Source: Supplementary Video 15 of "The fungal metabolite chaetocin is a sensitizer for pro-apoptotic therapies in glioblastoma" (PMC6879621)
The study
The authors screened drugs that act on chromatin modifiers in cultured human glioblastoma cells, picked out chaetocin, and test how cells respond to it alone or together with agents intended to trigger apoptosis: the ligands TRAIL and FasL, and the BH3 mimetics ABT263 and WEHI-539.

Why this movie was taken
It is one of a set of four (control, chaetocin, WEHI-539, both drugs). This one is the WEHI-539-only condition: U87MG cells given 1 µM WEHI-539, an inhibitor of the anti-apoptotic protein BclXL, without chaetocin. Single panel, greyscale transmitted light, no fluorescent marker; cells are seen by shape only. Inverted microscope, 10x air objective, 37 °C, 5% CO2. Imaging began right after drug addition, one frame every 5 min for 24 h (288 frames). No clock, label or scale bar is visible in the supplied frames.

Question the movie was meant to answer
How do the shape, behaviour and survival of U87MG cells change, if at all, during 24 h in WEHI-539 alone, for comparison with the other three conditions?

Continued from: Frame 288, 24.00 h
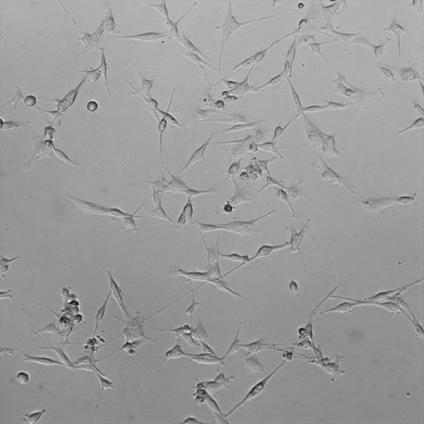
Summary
U87MG cells crawl by actin-driven protrusion, integrin grip and actomyosin contraction, and they survive while BclXL, Mcl-1 and their relatives restrain BAX and BAK. With BclXL inhibited, most cells kept doing all of this for 24 h. From the first hour they contracted and respread, so rounding alone did not mean death. Divisions recurred from 1.5 to 22.9 h, clear examples being at 1.51, 4.18, 5.7, 6.8 to 7.3, 8.6, 9.2, 10.6, 13.1, 14.1, 15.3, 16.4, 18.2 and 22.8 h: a smooth sphere became two bodies within five to ten minutes, sometimes with brief blebbing, and the daughters usually spread. Paired spheres also formed when neighbours rounded together, so not every pair was a division.

Probable deaths were scattered. The clearest was a spread cell above the right-hand strand that collapsed into blebs between 6.77 and 6.86 h and condensed; a cell attached to it blebbed from 9.03 h. A granular lower-left cell fragmented by 9.11 h, a central cell blebbed from 22.16 h and condensed, and a cell round for over five hours turned granular at 22.66 h. The darkest lower-left clump grew from a cell already carrying a black mass at 0.00 h, so it cannot be credited to the drug. Several bubbly groups stayed ambiguous. At 24 h the cells form more strands and clusters, with some dark clumps among them, and remain largely attached.

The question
The movie answers most of it. In this field, WEHI-539 alone did not stop adhesion, motility or division, and most cells looked viable: the spread cells at 0.00, 5.18, 10.54, 17.64 and 24.00 h show this, as do the sphere-to-pair-to-spread sequences at 6.77 to 7.28 and 12.96 to about 14.2 h. The textured, cell-covered area rose from about 21% to 28% of the field. A minority died, as at 6.86 h and at 22.16 to 22.75 h. In the companion movies, the matched control likewise keeps a spread, motile population and also holds some dark granular cells and long-lived round bodies, so part of this death may be background; chaetocin with WEHI-539 instead leaves many dark clumps and its covered area falls from about 29% to 20%. One field per condition, without a death marker, cannot settle a small difference from control, and nothing here tests BclXL engagement. Backup by Mcl-1 is plausible but not shown; in U87 cells, WEHI-539 plus an agent that lowers Mcl-1 killed more than either alone (PMC7464325).

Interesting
1. *Rounding without division.* A small central spindle became a sphere by 20.99 h and elongated by 22.08 h, and a second one nearby rounded by 22.41 h and respread by 23.00 h, neither cleaving. This could be a contractile cycle or failed mitosis. I am fairly confident of the reversibility, but not of the cause. Labelled histones and a RhoA or myosin reporter would separate them, with ROCK inhibition as a test.

2. *Living cells may gather dying ones.* Dark bodies at lower left converged around 18.9 h, and a bubbly mass was drawn to an attached cell by 22.08 h. Residual adhesion, traction or attempted engulfment could explain this. I am moderately sure of the association. A caspase reporter, a pH-sensitive corpse label and traction imaging would test it.

3. *How long can a round cell wait?* Most cells cleaved within about 0.5 to 1.7 h of rounding. One stayed round from 12.46 h to about 16.6 h, then divided; another stayed round from about 17.2 h and died at 22.66 h without dividing. In other cells, Mcl-1 is degraded during prolonged mitotic arrest (PMC4868679), and acute BclXL loss hastens death there even though it stabilises Mcl-1 (PMC10764939). If these two were held in mitosis, delay may be where BclXL matters; two cells make this tentative, and weak attachment is an alternative. Tracking H2B-labelled cells with a caspase reporter, with and without an Mcl-1 inhibitor and against vehicle, would test it.

